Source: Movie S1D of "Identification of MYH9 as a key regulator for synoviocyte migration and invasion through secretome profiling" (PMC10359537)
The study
The authors catalogue proteins secreted by fibroblast-like synoviocytes from patients with rheumatoid arthritis (RA-FLSs), then test what one of them, MYH9 (the heavy chain of non-muscle myosin IIA), does in these cells.

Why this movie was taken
It is one of four wound movies comparing control siRNA with MYH9 siRNA, under IL-1β or TGFβ. Here RA-FLSs were transfected with MYH9 siRNA, the cell layer was scratched with a pipette tip, and TGFβ (10 ng/mL) was added. Single panel, greyscale transmitted-light view of live cells; no fluorescent marker. The cell-free band is the wound. The printed clock (h:min:s) runs from 0:00:00 to 16:40:00 over 101 frames, about 10 min apart. Printed scale bar 1000 µm.

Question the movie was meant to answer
How do the cells beside the wound behave, and what happens to the cell-free area over time, when MYH9 is targeted by siRNA under TGFβ?

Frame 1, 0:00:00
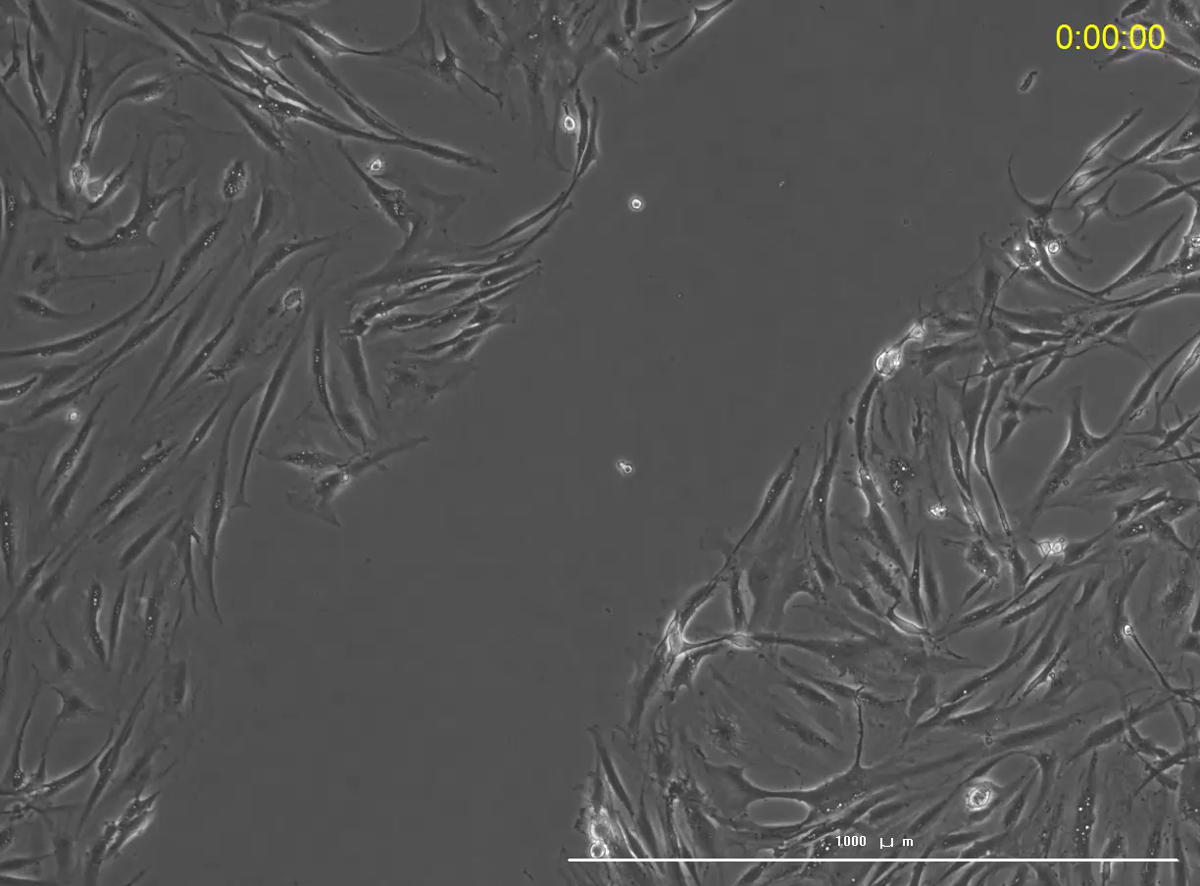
Rheumatoid synovial fibroblasts, the lining cells that invade cartilage in the diseased joint, have just lost their neighbours along a scratch and now border a strip of bare substrate. They migrate as mesenchymal cells: actin polymerisation pushes a lamellipodium forward, new adhesions grip the substrate, and myosin IIA pulls on actin bundles to mature those adhesions, move the cell body and detach the tail. MYH9 siRNA should deplete the heavy chain of that motor, while TGFβ, known in other fibroblasts to promote contractility, matrix production and often motility, supplies the stimulus. The movie therefore asks whether cells short of myosin IIA can still fill the gap; protein loss itself cannot be seen here.

At time zero the wound is open, roughly 500–600 µm across and empty except for a few small rounded cells or remnants, probably dislodged by the tip. The fibroblasts are mostly long spindles in locally aligned bundles with gaps between them, so this is a loose mesenchymal layer rather than a sealed epithelial sheet. Many border cells lie along the wound edge, and few have broad protrusions into it. Phase-bright, rounded cells on the edge were probably injured or partly detached by scratching. Direction and speed cannot yet be judged.

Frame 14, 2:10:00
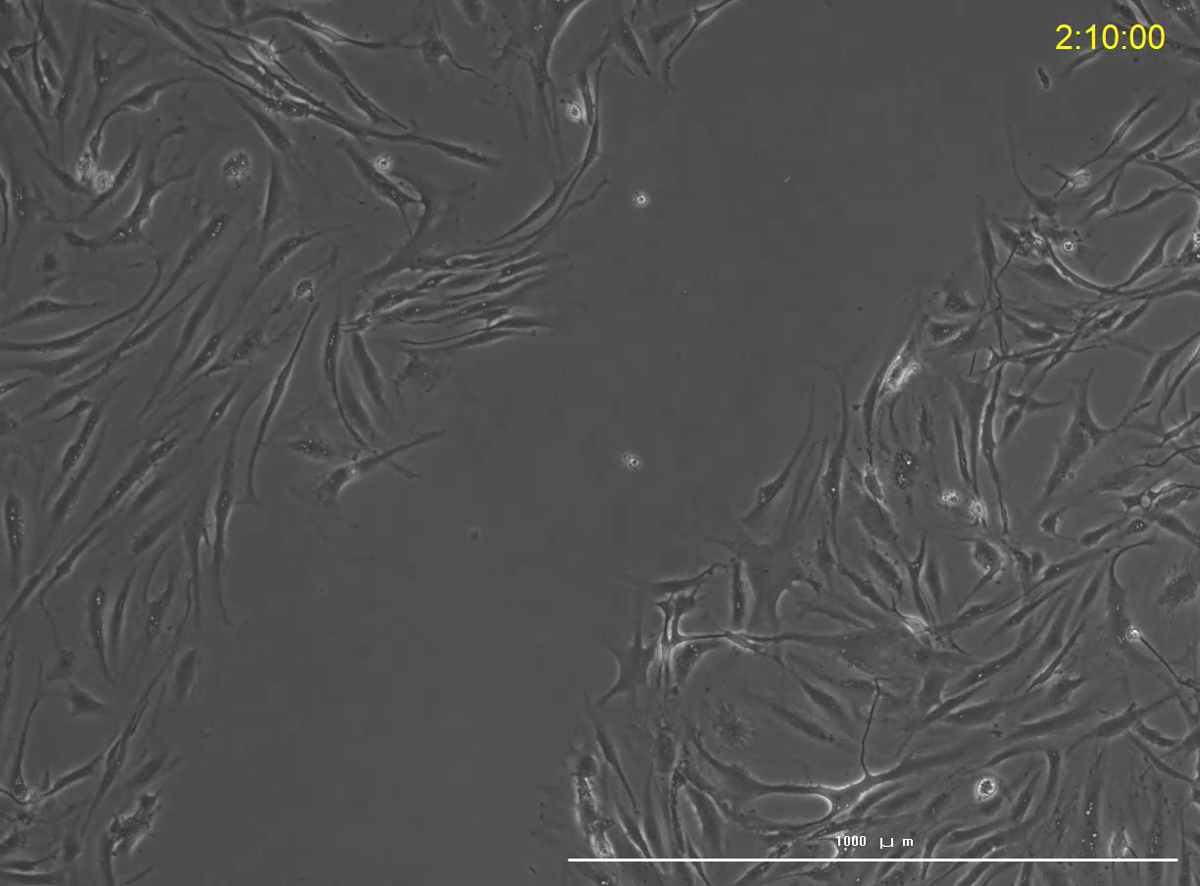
The border fibroblasts have moved from recovering after the scratch to probing the free space, mostly by protrusion and with little body movement. On the lower part of the right-hand margin, compact, phase-bright cells flatten from about 40 min and put out pointed and fan-shaped extensions, while spindles just above send thin processes along and into the gap. Across the wound, the aligned spindle bundle extends its tips by roughly 40–50 µm. The gap remains wide open, with most cell bodies near where they began.

Actin assembly probably drives this first step, which needs little myosin II; adhesion maturation, body translocation and tail release depend on it more. Protrusion without much advance would fit MYH9 depletion, but also a normal early lag, and one movie without its control cannot separate them.

Behind the edge, a bright rounded cell or pair flattens within about 40 min, either respreading after injury or leaving mitosis. So not every bright cell was irreversibly damaged.

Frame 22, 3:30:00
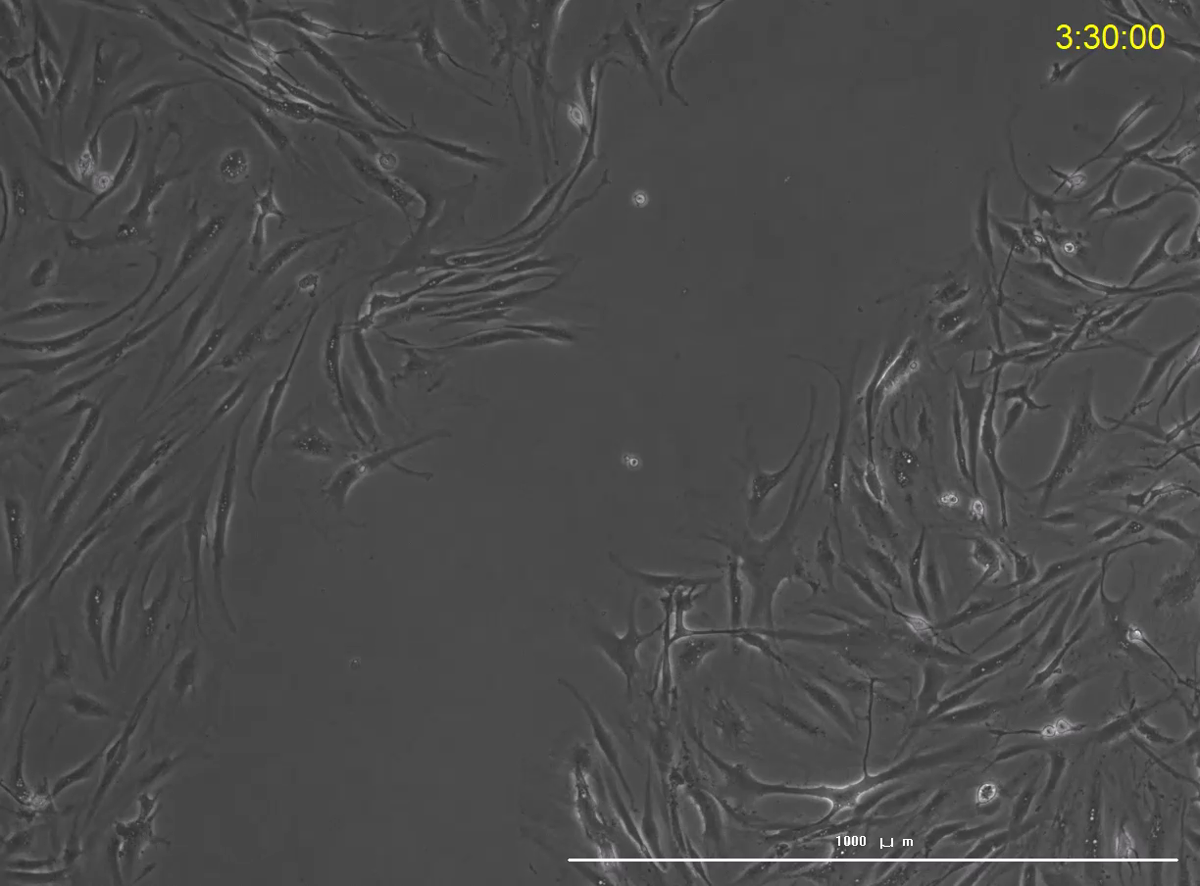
The border fibroblasts keep extending into the wound, but slowly and unevenly, and few cell bodies follow. The lowest spindles of the aligned bundle push their tips roughly 40 µm further. Opposite them, near the bottom of the wound, a spindle sends a tapered process about 35 µm into the gap, while several neighbours hardly shift. The front remains individual processes rather than a sheet, and the gap stays wide open. Slow body translocation still fits weak myosin IIA traction, but equally a loose layer early in repair.

Behind both edges, fibroblasts divide. On the left, a spindle rounds up at 2:20, cleaves into two phase-bright lobes by 3:00, and its daughters respread as two small cells with their own processes by 3:30. Deep in the right-hand layer, a spindle rounds up at 3:10, still tethered by thin fibres, and is already pinched into two lobes at 3:30. Each furrow forms within about 10 min, so enough myosin II, probably residual IIA or IIB, remains for cytokinesis. If siRNA has depleted the motor in these cells, the loss is not deep enough to stop division.

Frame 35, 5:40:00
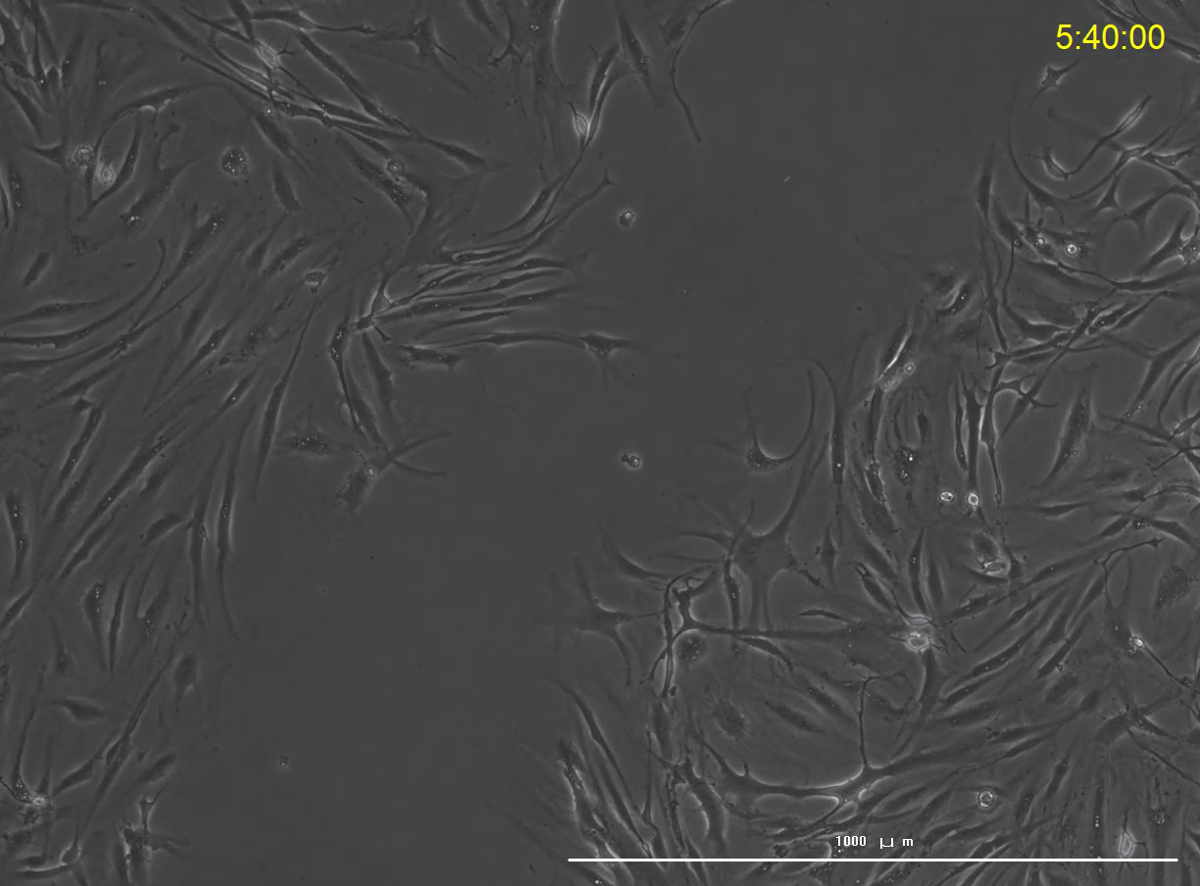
A few border fibroblasts now progress from probing to moving. The lowest spindle of the aligned bundle drives its tip about 110 µm further, and a branched cell body now lies beyond its neighbours, whose tips barely shift. So at least some cells can move their bodies, at roughly 50 µm/h at the tip. Either they keep enough myosin IIA, since siRNA knockdown is usually partial and varies between cells, or myosin IIB and actin-driven protrusion suffice.

Opposite, a star-shaped cell shifts roughly 50 µm toward the wound behind fine branched processes, and its neighbour fans out several tapered ones. Branching like this fits weak contractility, which would let competing protrusions persist, but is not specific. The lower left edge hardly moves, so the gap stays wide open.

Division also goes to completion. The two lobes deep in the right-hand layer flatten and pull apart as two daughters from 3:50, joined by a thinning bridge at 4:10–4:30 and well separated by 5:00. A spindle just behind the lower right edge rounds up from 3:50 and is two bright lobes by 4:30, respreading by 5:00. Another cell in that layer rounds up at 5:20 and is still round at 5:40, probably in mitosis.

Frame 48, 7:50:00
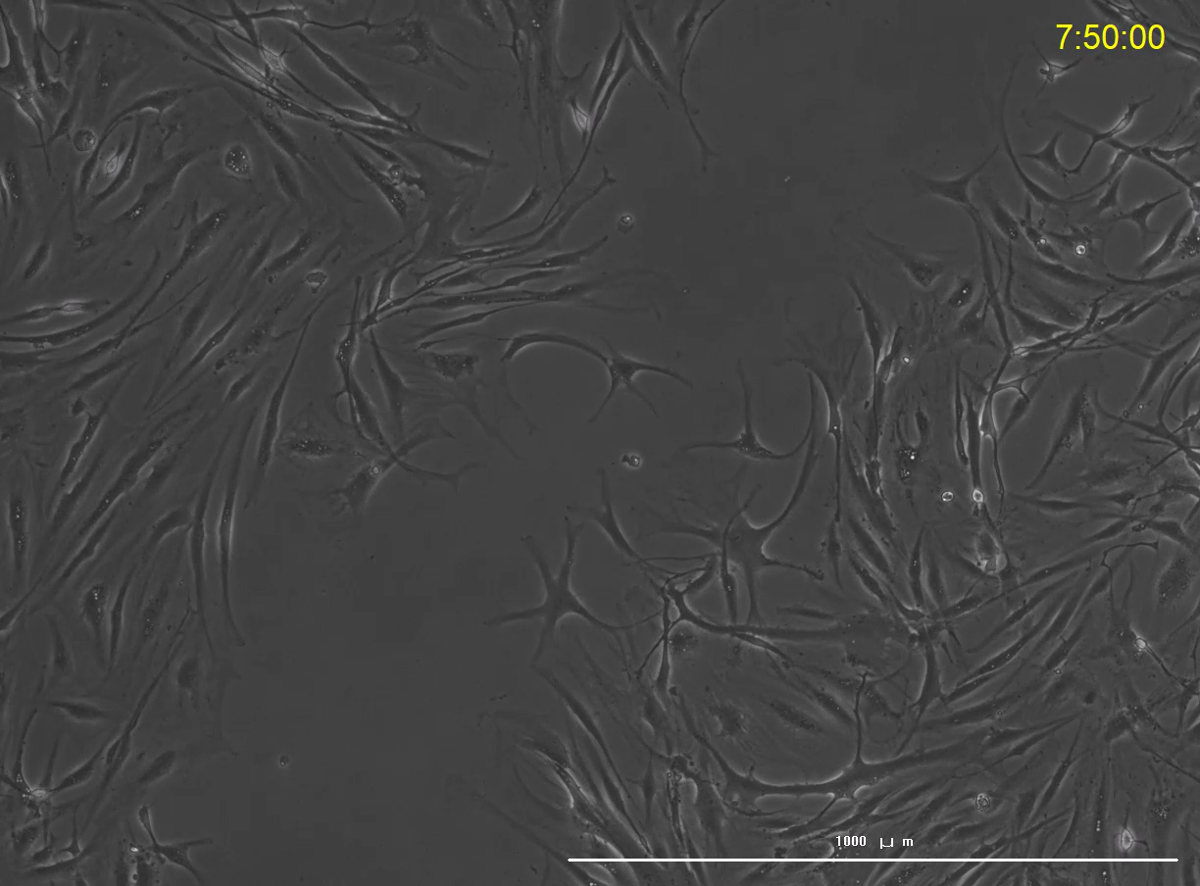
Body migration has now spread to more border cells, mostly on the right, so the wound narrows unevenly through individual cells rather than a joined front. The star-shaped fibroblast moves its body about 70 µm into the gap, roughly 30 µm/h, trailing a long process. The lead fibroblast pushes its tip another 80 µm and its body about 50 µm. Behind it, still touching, a second spindle bends into an arch and draws its rear in by about 40 µm. With a branched cell opposite also extending, the leading tips are now only about 100 µm apart. Near the bottom, spindles send faint protrusions roughly 100 µm outward, while the lower left edge scarcely advances.

Rear shortening and body movement mean some traction survives, probably from residual IIA or from IIB. Long tails and several competing arms resemble other cells lacking myosin IIA, which become branched and leave long trailing extensions (PMC8391736), but sparse fibroblasts can look similar. The concave edges between arms also suggest cortical tension persists.

Division continues behind both edges: the rounded, fibre-tethered cell deep in the right-hand layer cleaves in two at 5:50 and its daughters flatten by 6:10, and two left-side cells do the same by 6:20 and 7:30.

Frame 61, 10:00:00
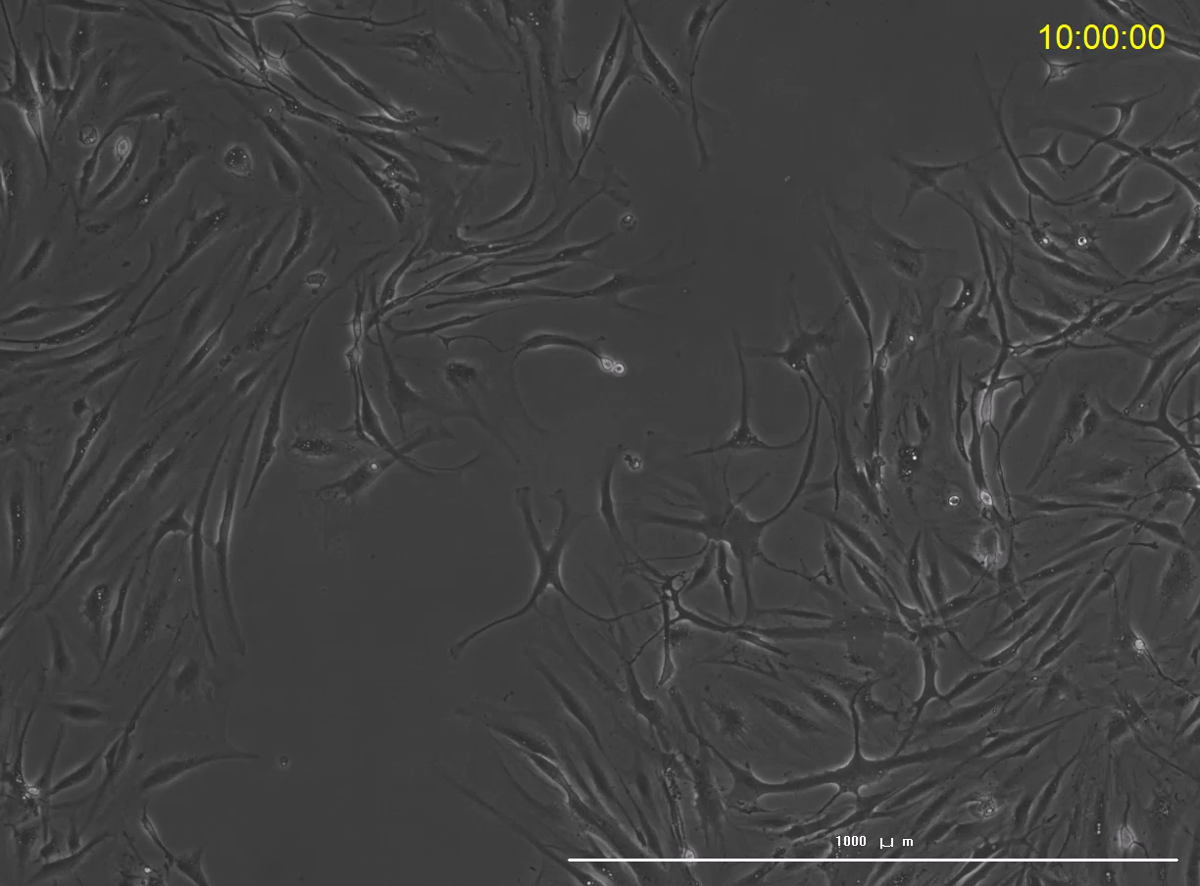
The foremost fibroblast on the left pauses migration and divides inside the wound. Still branched at 8:30, it is rounded on thin fibres by 9:00 and becomes two touching, phase-bright bodies from 9:40, the appearance of cytokinesis just completed or in progress. Rounding withdraws its leading arms, so the near-bridge widens again; mitosis thus costs the front some reach before it can add a cell. The arched spindle behind it stays spread. At the base of the same bundle, another spindle rounds from about 8:30 and is two-lobed at 9:30. Both furrows again imply enough working myosin II (residual IIA or IIB).

Elsewhere, advance stays slow and individual. The star-shaped cell reorganises into an X, extending one arm roughly 70 µm into the gap while its body shifts mainly along the wound. Spindles below creep forward, and a cell at the lagging lower left edge sends out a long tapered process, although its body stays put. Protrusion thus continues to outpace directed body movement, consistent with weakened traction but not proof of it, and the wound remains open.

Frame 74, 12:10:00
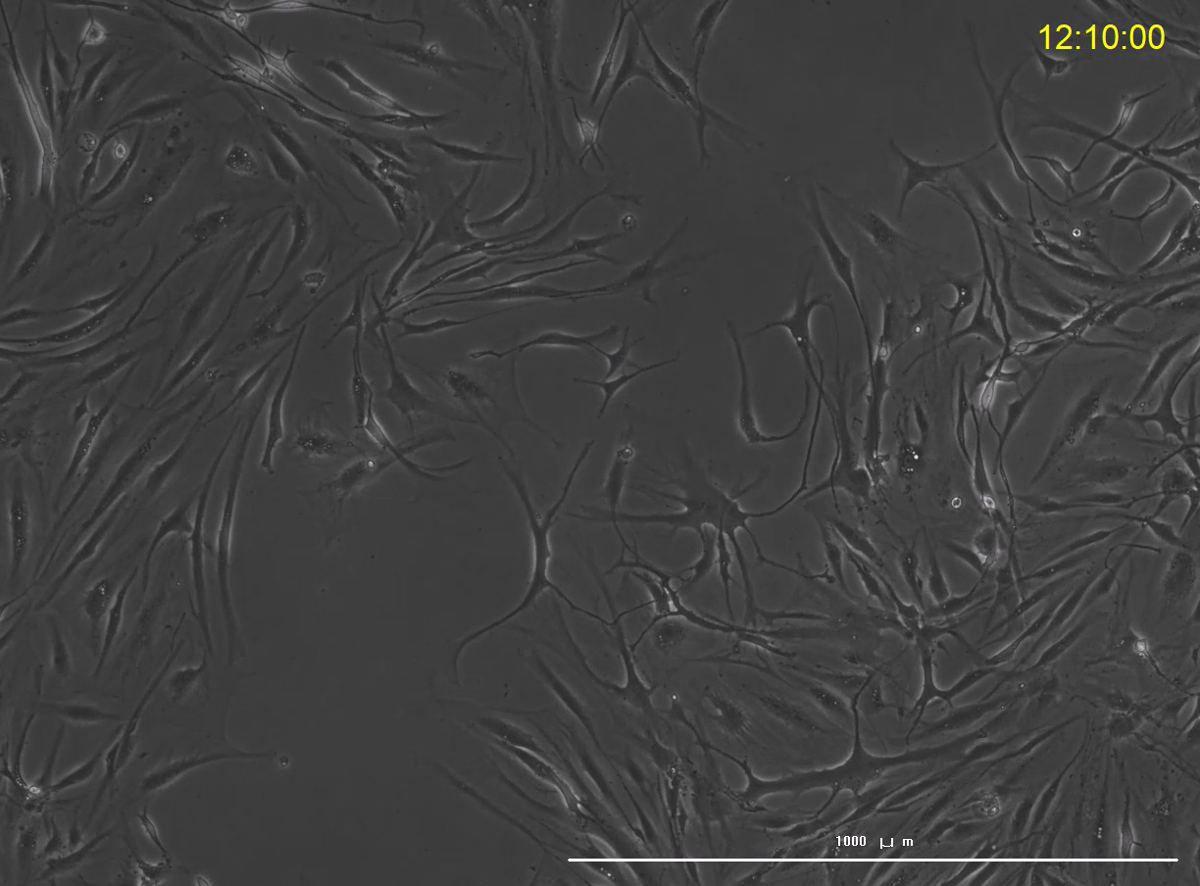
The leading fibroblast completes its division inside the wound: its paired bright bodies separate to about 50 µm by 10:40, begin respreading by 11:00, and are two small branched cells by 12:10. Furrowing and abscission-related separation therefore still work here, powered probably by residual myosin IIA or by IIB, or because this cell was poorly depleted. The daughters add cells to the gap and restart protrusion, so some cover comes from division as well as migration.

Contractile retraction also survives. Just behind the right-hand edge, a long process shortens by roughly 150 µm between 10:00 and 11:00, and a three-armed cell facing the daughters withdraws one arm to become a smooth curve by 11:30. This weakens any reading of total traction loss.

Protrusion still leads: the X-shaped cell lengthens along the wound, its upper arm nearly reaching a thin process from the left, and a many-armed neighbour extends about 90 µm gapward with little body movement. The lower wound remains open.

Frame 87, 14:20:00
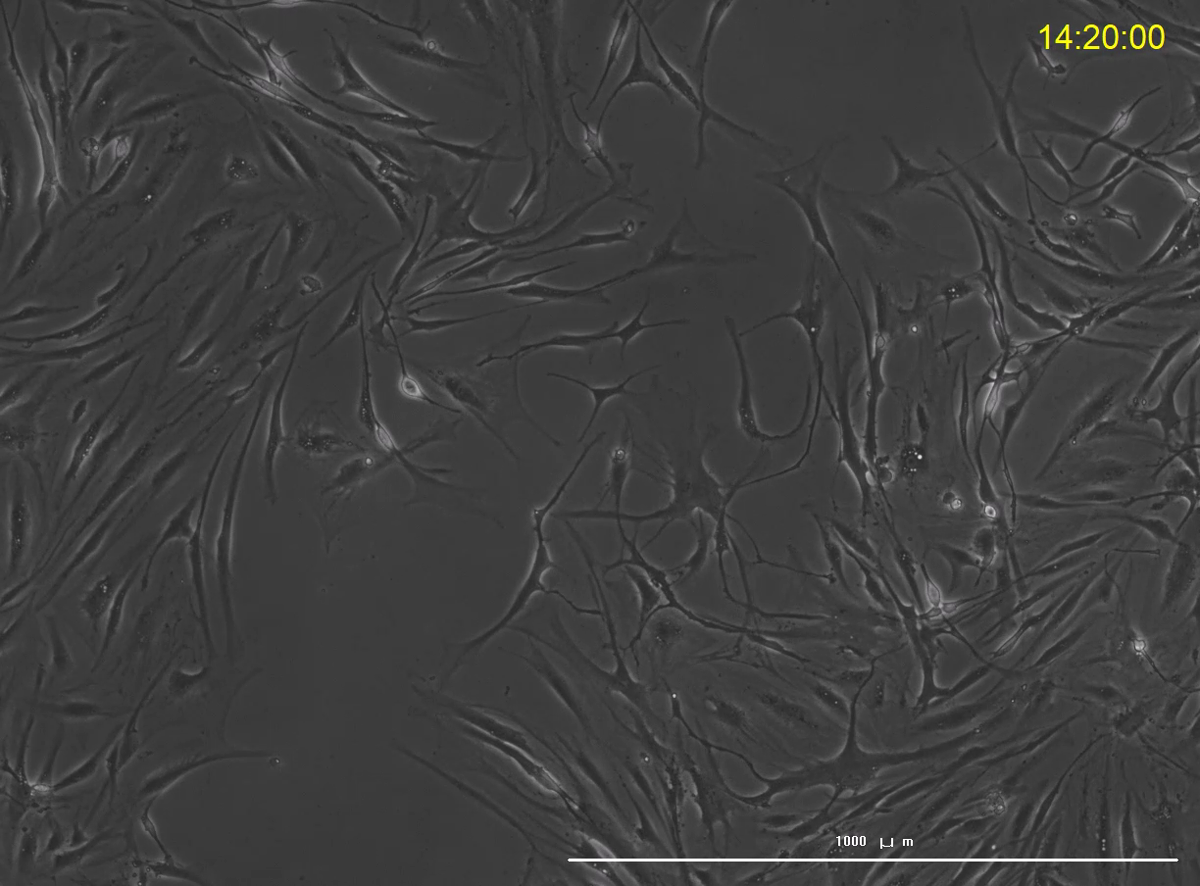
The fibroblasts now bridge the middle of the wound through individual contacts, while the area below stays cell-free. The two daughters draw about 120 µm apart. The upper one sends an arm across the gap, and the lower becomes three-armed, with one process apparently touching the X-shaped cell's upper arm near 13:50–14:00. Above them, a bundle cell carries its body and leading tip forward by roughly 50–60 µm, and an opposing spindle broadens its tip into a fan, probably a lamellipodium. Division therefore helps supply the bridge.

The X-shaped cell pulls in its upper-left arm from 13:30 until it is gone at 14:20, and its curved lower process straightens, so it is now more bipolar. This suggests that contractile tension persists and can resolve competing protrusions, though the cell body hardly advances. Residual IIA or IIB could supply it.

Behind both edges, a burst of divisions proceeds normally. A cell at the far left cleaves by 12:50, one on each side of the wound by 13:10, and another in the right-hand layer by 14:10, with its neighbour rounding beside it. A left-edge spindle is rounded by 14:10, probably entering mitosis. The lower-right spindles creep 40–60 µm outward while the lower left edge still barely moves.

